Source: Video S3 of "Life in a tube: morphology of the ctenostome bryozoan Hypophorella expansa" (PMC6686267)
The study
The authors re-examine the anatomy of this colonial boring bryozoan, which lives between the layers of parchment-like polychaete tubes, using live observation and confocal microscopy of fixed, stained colonies. They look for features related to its habitat.

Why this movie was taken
It is part of the live observations made before fixation. Colonies came from Chaetopterus sp. tubes dredged at 30 m depth off Rovinj, Croatia. It shows a single view of an autozooid (feeding individual) seen through the tube material; no marker or stain is described, and colours are those of the specimen and tube. The autozooid is oval and transparent, attached to a thin stolon, and has two spherical space balloons at its distal end, with the aperture between them. Inside is the polypide (tentacle crown, gut and associated muscles and nerves). The dark round bodies are not identified in the paper. Frame interval, playback speed and scale are not stated; many frames are duplicates.

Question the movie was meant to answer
What movements, if any, does the polypide make inside a living autozooid, and which parts move?

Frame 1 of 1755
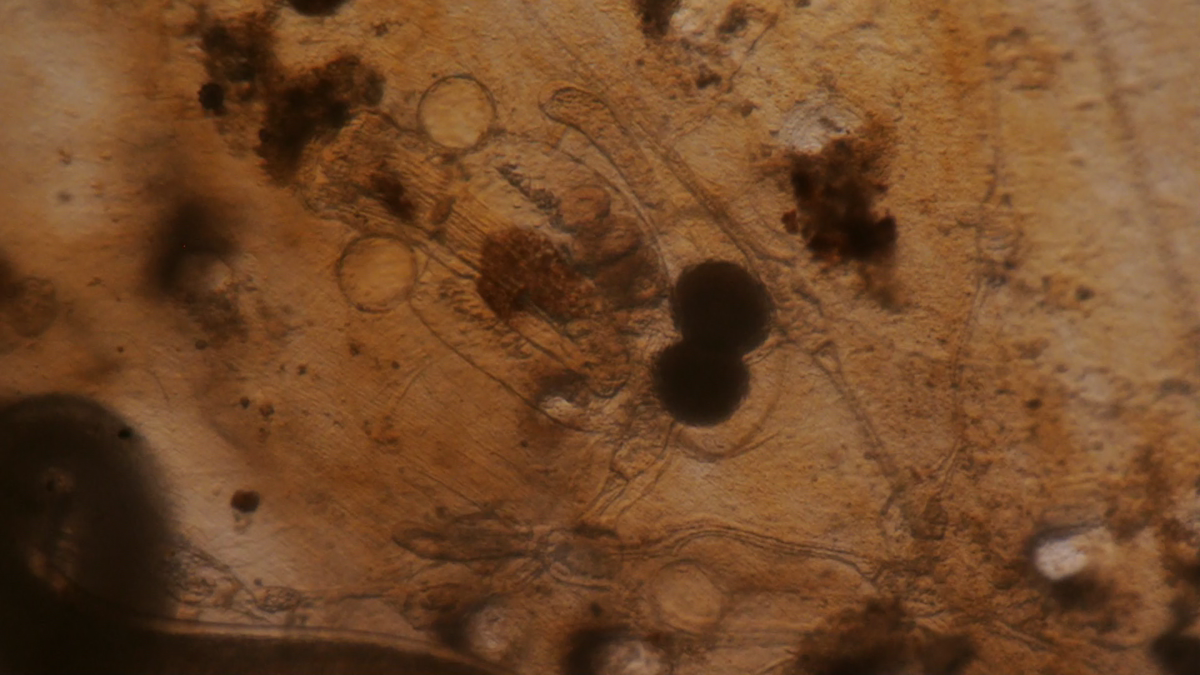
This is a feeding autozooid of *Hypophorella*, a transparent, flexible body wall (cystid) housing a polypide of ciliated tentacles, a U-shaped gut and their muscles and nerves. The paired space balloons, seen as hollow spheres flanking the distal end, mark the aperture between them; they probably help hold the layers of worm tube apart there. In other ctenostomes, parietal muscles compress the body wall and raise coelomic pressure, pushing the tentacle crown out through the aperture. Retractor muscles pull it back rapidly, and cilia and gut-wall muscles move food. The movie asks which of these parts move in life.

At this moment the polypide is retracted, as no tentacles spread beyond the aperture. The parallel strands running inward from between the balloons are probably the folded tentacles within their sheath, perhaps with apertural muscles overlapping them. Deeper in, the granular brown mass is probably stomach or caecum, coloured by its wall or contents, and the rounded lobes beside it are probably other gut regions. Rows of short, comb-like elements along both flanks could be parietal muscle bundles. Two opaque spheres near the proximal end remain unidentified. A single frame cannot show movement, so whether the gut, tentacles or muscles are active is still open.

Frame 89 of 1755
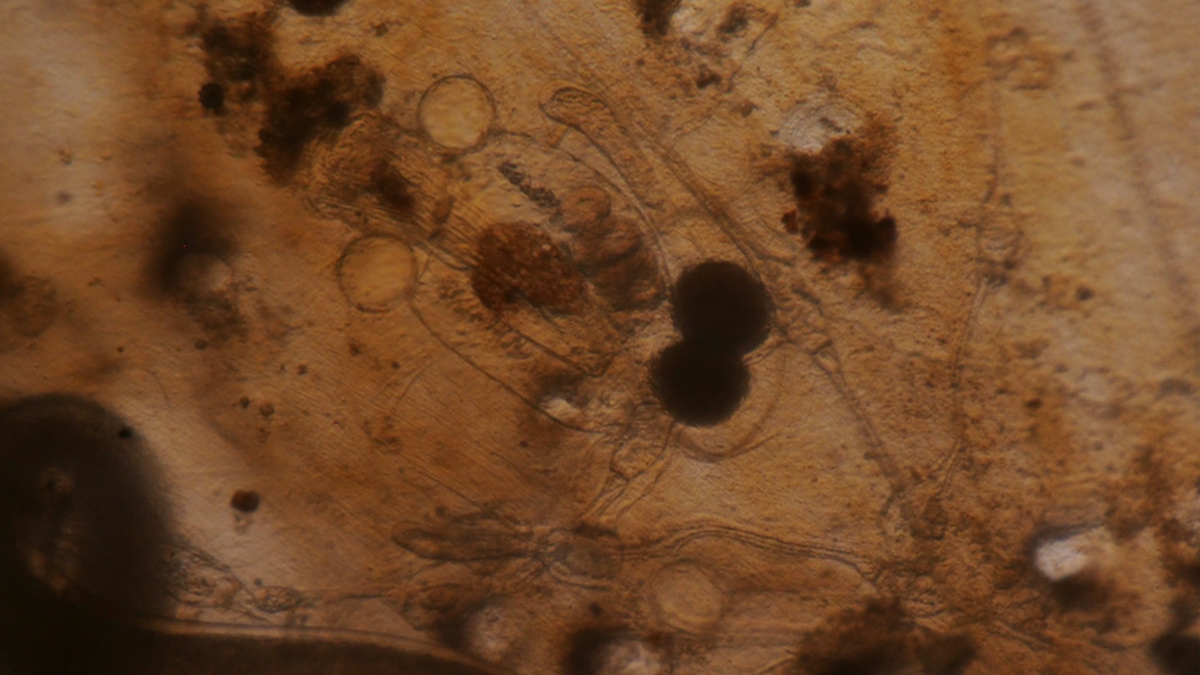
The polypide moves inside a cystid that otherwise stays put. It is almost still for most of this interval, then changes abruptly near the end. The granular brown gut region, probably stomach or caecum, shifts slightly toward the aperture and becomes rounder, while the neighbouring gut lobes change outline and the soft tissue on its proximal side is rearranged. The apertural tissue between the balloons also changes, and its lengthwise strands become less distinct. The balloons and the two opaque spheres hold their positions, so this is internal movement, not drift of the specimen.

Because gut and apertural region change together, a muscle-driven shift of the whole polypide seems more likely than gut peristalsis alone, though the rounding of the brown region could include contraction of its own wall. A brief parietal-muscle squeeze could push the polypide distally, but no clear narrowing of the body wall supports that yet. No tentacles emerge, so the polypide remains retracted.

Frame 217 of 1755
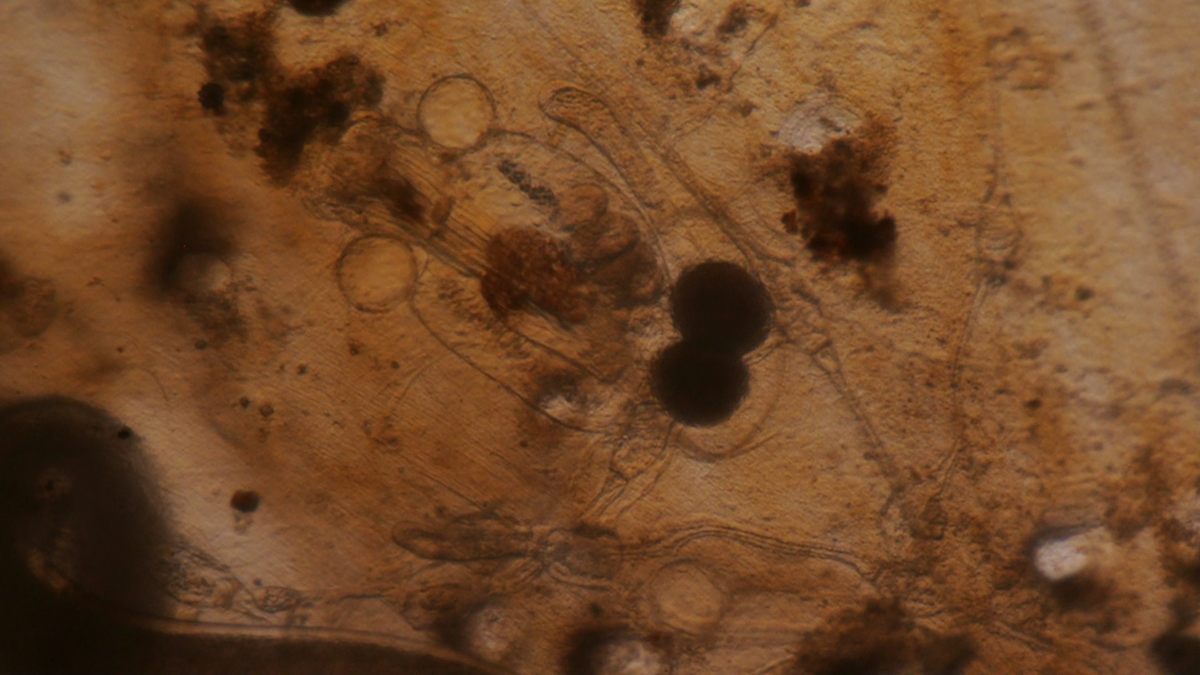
The retracted polypide makes another brief movement, this time in the opposite direction. The gut creeps slowly back over most of the interval, then in the last few frames the brown gut region, probably stomach or caecum, jerks a short way proximally, away from the aperture. The dark tissue between the balloons moves inward with it, and the folds there change shape. The soft tissue on the gut's proximal side also rearranges, and its outlines blur, probably because it is moving. The rounded lobes beside the brown region shift slightly the other way, toward the aperture.

Gut and apertural tissue are pulled together while balloons and body wall hold still, and the step is abrupt after a long rest. A retractor-muscle twitch explains this better than passive recoil of the kind that could drive the slow creep, and gut peristalsis alone would not easily move the apertural tissue. The opposite shift of the lobes shows that the polypide is not a rigid unit: they may be another limb of the U-shaped gut, or be pushed by displaced fluid. The tentacles remain inside, so these are small adjustments within a retracted polypide, not feeding extension.

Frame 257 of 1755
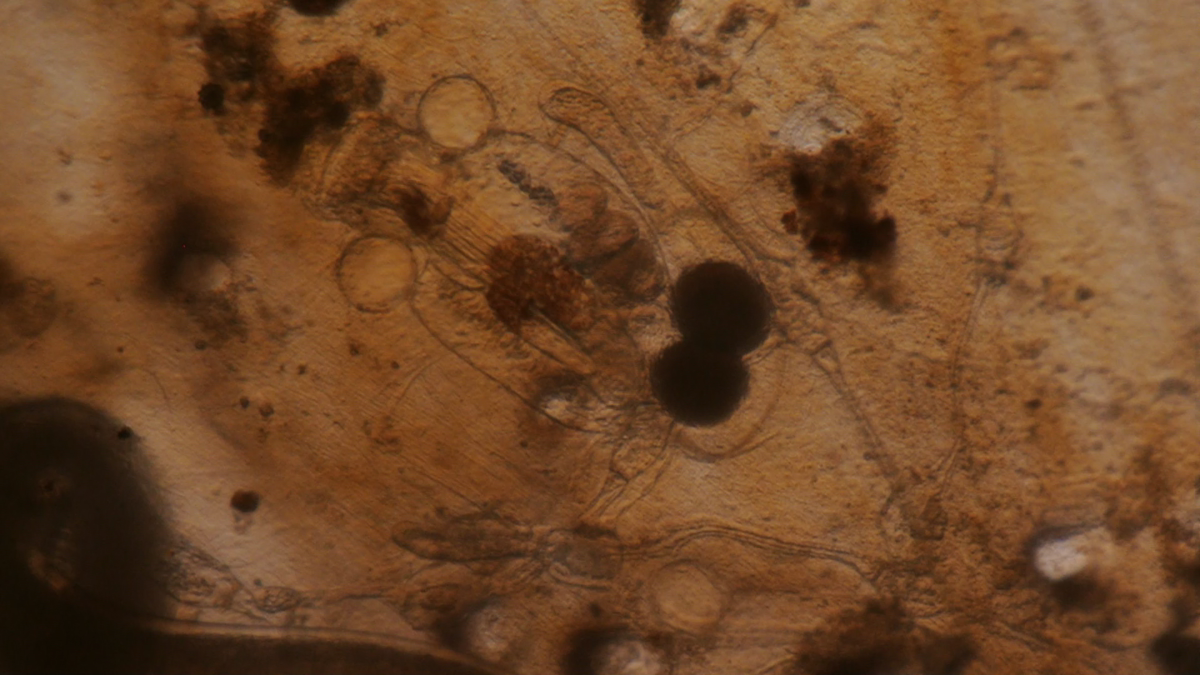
The polypide is tugged inward twice, and stays retracted. The earlier pull runs on for a few frames, then partly rebounds toward the aperture, and the polypide rests for a while. Just before the end a second, larger tug comes abruptly. The dark tissue between the balloons bunches up and moves proximally, closing the gap to the small brown body beside it, and curved folds appear in the wall nearer the aperture. The brown gut region, probably stomach or caecum, jerks proximally by roughly a tenth of a balloon's diameter, while the neighbouring lobes again shift a little distally. A pale, straight strand becomes distinct on the gut's proximal side.

Gut and apertural tissue jump together, so retractor twitches probably start both tugs, and the partial rebound fits elastic tissue and coelomic pressure acting against them. The apertural tissue travels farther than the gut, so apertural muscles probably also fold the vestibular wall inward. The small brown body does not move, so it seems anchored at the inner end of the vestibule. It could be the closing diaphragm, or the end of the hindgut or a faecal pellet, because in this species the anus opens almost at the vestibular wall (PMC7496372). The strand could be a retractor bundle or a gut part. The body wall and balloons hold still, giving no sign of a parietal squeeze.

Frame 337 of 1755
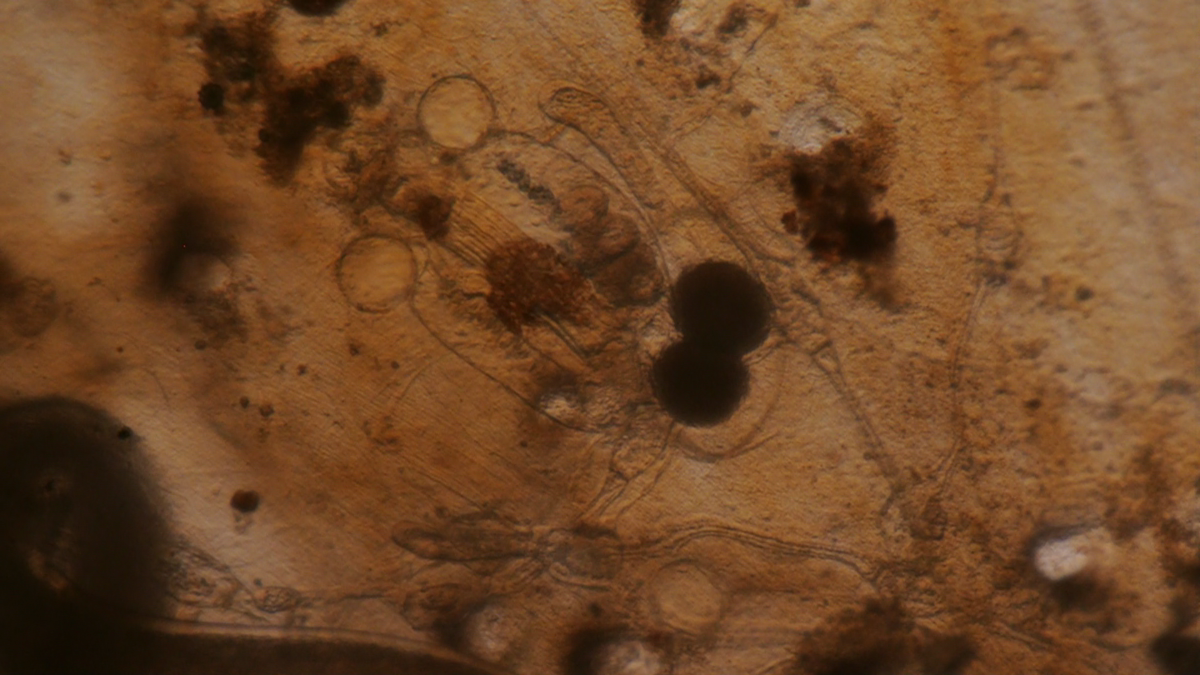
The zooid keeps folding its apertural wall inward while the large brown gut region almost rests. The change proceeds in small quick steps with slower folding between them. The broad, curved folds at the distal end first narrow, then draw together into a rounded knob with a dark crease at its centre, and finally shrink to a small puckered mass, linked by a fold to the dark tissue between the balloons. That tissue is drawn proximally over the small brown body, which itself stays in place.

Large movement confined to the distal end supports local action by apertural muscles, probably rolling and puckering the vestibular wall inward. At several of the quick steps, near frames 298 and 325 for example, the gut and the tissue proximal to it are nudged inward in the same instant, so brief retractor tugs probably accompany the folding. Passive relaxation of a partly everted wall could not easily give such steps. The pale strand persists while the gut rests, so it need not mark a brief retractor contraction. The balloons and body wall again show no squeeze.

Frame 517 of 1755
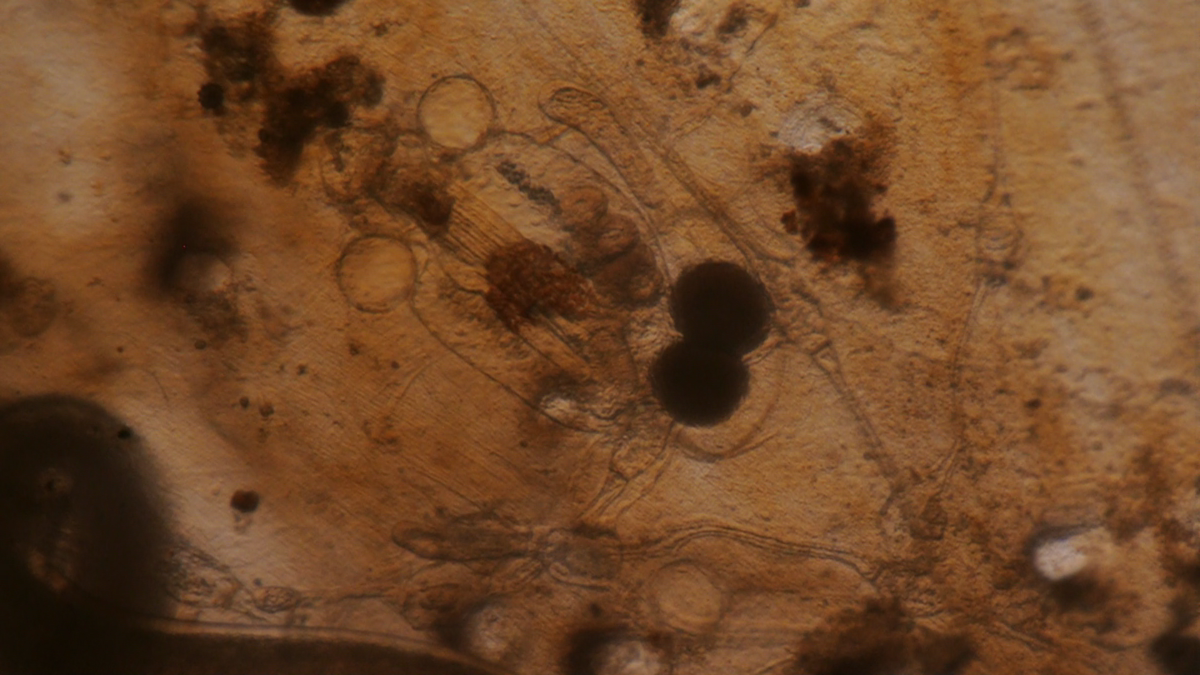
The zooid finishes folding its apertural wall inward and then slowly reverses it, while the polypide stays retracted. The puckered mass is drawn deepest near frame 360. From then on it reopens gradually and without jumps, into a rounded lobe by about two-thirds of the interval and finally a broader, paler, thin-walled bulge beyond the balloons. The small brown body stays in place and loses definition, probably because dark tissue lies over it.

The smooth return contrasts with the stepwise infolding, so relaxation of the apertural muscles probably lets residual coelomic pressure and wall elasticity push the vestibular wall back outward. The parallel strands, probably folded tentacles, and the large brown gut region barely move, so the wall can open without advancing the whole polypide.

The comb-like row beside one balloon also acts on its own. Between about frames 390 and 420 its distal half loosens into separate, finer elements while the gut, balloons and nearby stolon stay still and sharp, and by the end it is compact again. If these are parietal muscle bundles, this is probably a brief change of state in some of them, too limited to push the polypide. Feeding and gnawing remain unproven.

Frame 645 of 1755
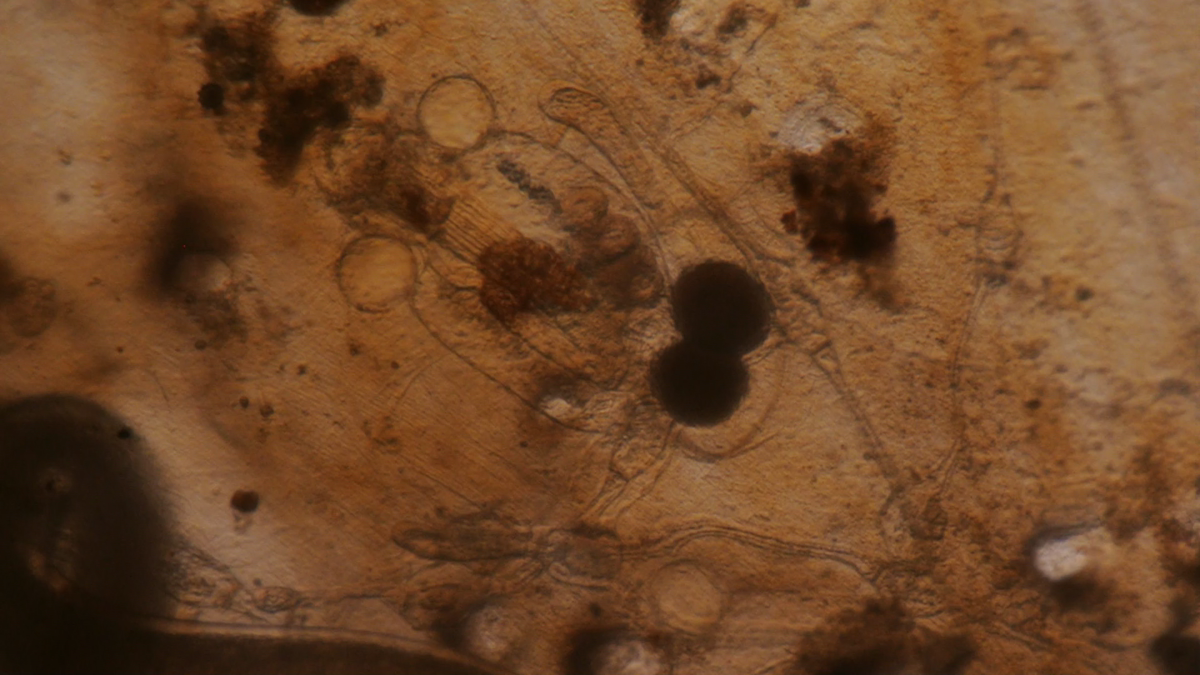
The retracted polypide makes another short push toward the aperture, repeating the movement first seen around frame 89. It rests for about four-fifths of the interval, apart from the slow continued opening of the apertural wall. Near frame 620 the soft tissue proximal to the gut and the dark apertural tissue start to move distally. The large brown gut region, probably stomach or caecum, follows about ten frames later, losing its angular proximal corner, rounding up and moving slightly distally. The small brown body stays anchored, and the apertural wall beyond it spreads and darkens in patches, as if tissue were being pressed into it.

Gut and apertural tissue again move in the same direction, so raised coelomic pressure or slackening retractors probably let the polypide advance. The lag of the brown region suggests that it is carried along or changes shape after the rest has begun to move. The pale strand proximal to the gut blurs as the gut rounds; it may be a slackening retractor bundle or another limb of the gut shifting. The cystid wall does not narrow, and no tentacles emerge, so this is at most a partial, incomplete push.

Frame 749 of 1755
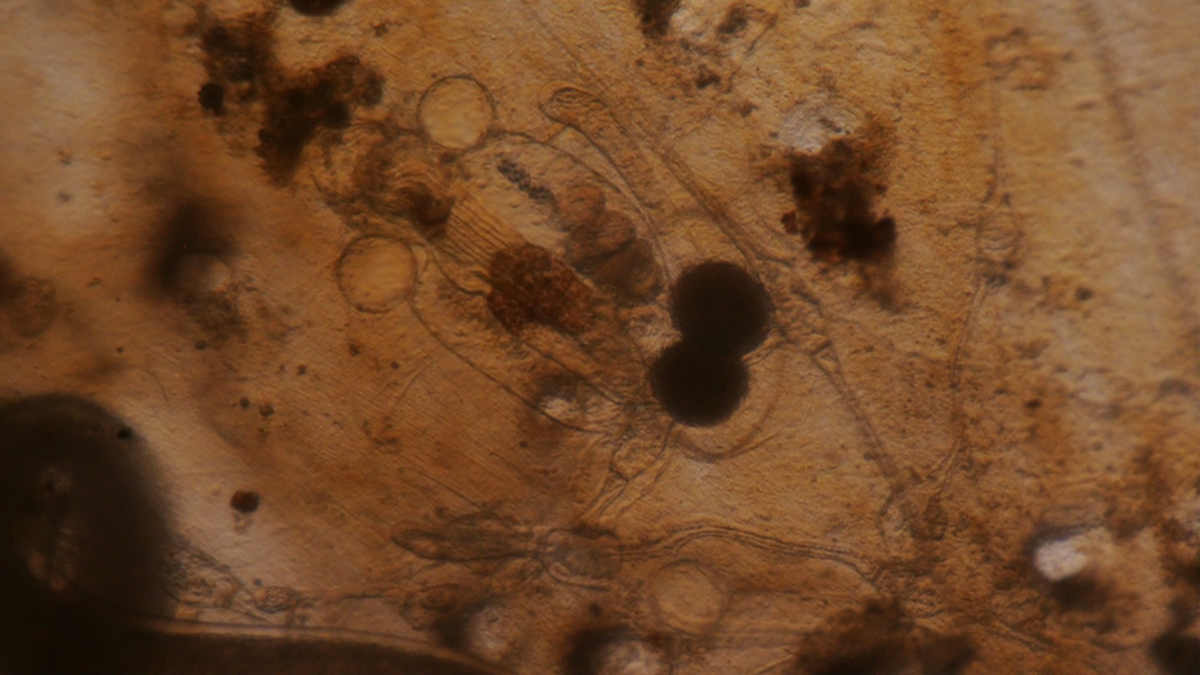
The retracted polypide gives back its short push in two phases, a slow slide and then an abrupt pull. The soft tissue proximal to the gut keeps advancing until about frame 680. The brown gut region, probably stomach or caecum, then slips gradually proximally and covers about half of its return over the next 40 frames. Near frame 745 it jerks the rest of the way in a few frames and becomes more elongated. The neighbouring lobes stand out as separate, rounded outlines and jump a short way distally, opposite to the gut. Curved folds reappear in the apertural wall as dark tissue is drawn inward over the small brown body, which stays in place.

The slow slide fits falling coelomic pressure or weak retractor tone. The abrupt step fits a retractor twitch tugging the base of the tentacle crown, because the parallel strands lengthen and straighten as the gut is carried along. The lobes may be another limb of the U-shaped gut that see-saws against the brown region, or may be pushed by displaced fluid. The body wall and balloons stay in place, so the advance, slide and pull are internal.

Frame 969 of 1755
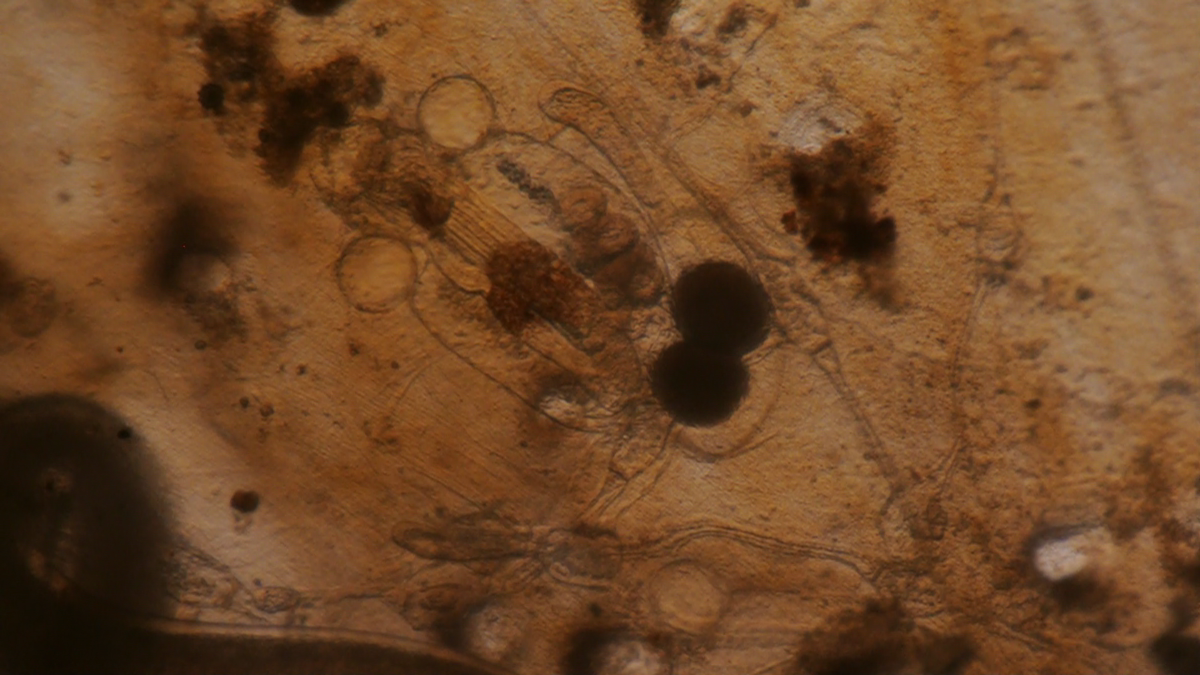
The withdrawal ends with a few small, quick tugs on the apertural tissue, the last clear one near frame 766, and the polypide then settles into a long retracted rest with no new push toward the aperture. The brown gut region, probably stomach or caecum, stays almost in place. The dark apertural tissue, pulled farthest in at first, eases slowly outward again, and the curved folds beside it flatten and fade, while the small brown body does not move. The neighbouring lobes, which had jumped distally, slide back over the first 70 frames or so and keep sharp creases between them.

Quick tugs followed by a slow, smooth return suggest brief muscle twitches, by retractors and perhaps apertural muscles, opposed by steady coelomic pressure and tissue elasticity. The return of the lobes is enough to explain their changing outline, and no travelling wave shows peristalsis. The parallel strands, probably folded tentacles, remain straight. Near frame 900 a few of the comb-like elements loosen slightly while the polypide rests, again hinting at local activity if they are parietal muscles. The cystid and balloons hold still.

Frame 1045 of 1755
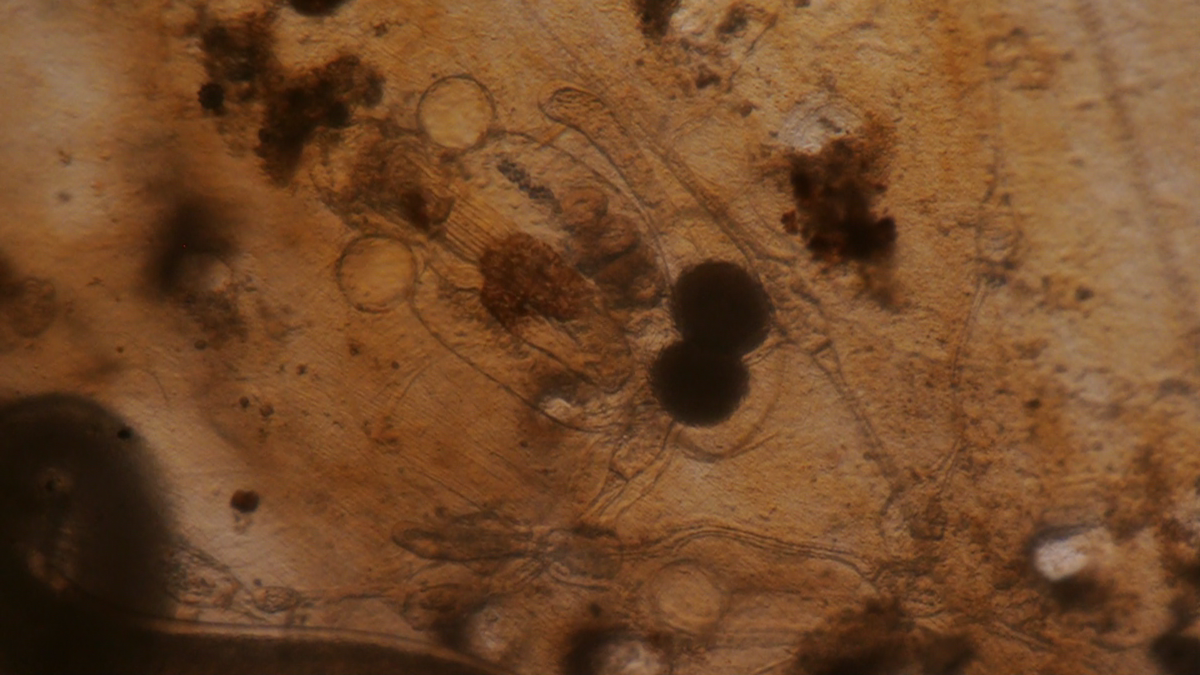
The retracted polypide makes a third short push toward the aperture, matching those seen near frames 89 and 645. It stays nearly still for most of the interval, with a very small preliminary advance near frame 1010, then shifts mainly in the last ten frames. The brown gut region, probably stomach or caecum, moves slightly distally and loses its angular outline. The dark apertural tissue moves outward from over the small brown body, which stays anchored, and the apertural wall beyond it changes its folds.

The parallel strands, probably folded tentacles, lose their sharp, straight look, and the pale strand proximal to the gut gives way to softer, curved outlines. Both changes fit slackening retractors, with coelomic pressure easing the polypide forward, although tilt could contribute. The recurrence of the same pattern strengthens the case for repeated muscle-controlled adjustment over isolated gut contraction. The cystid shows no squeeze, the comb-like rows keep their form, and no tentacles emerge.

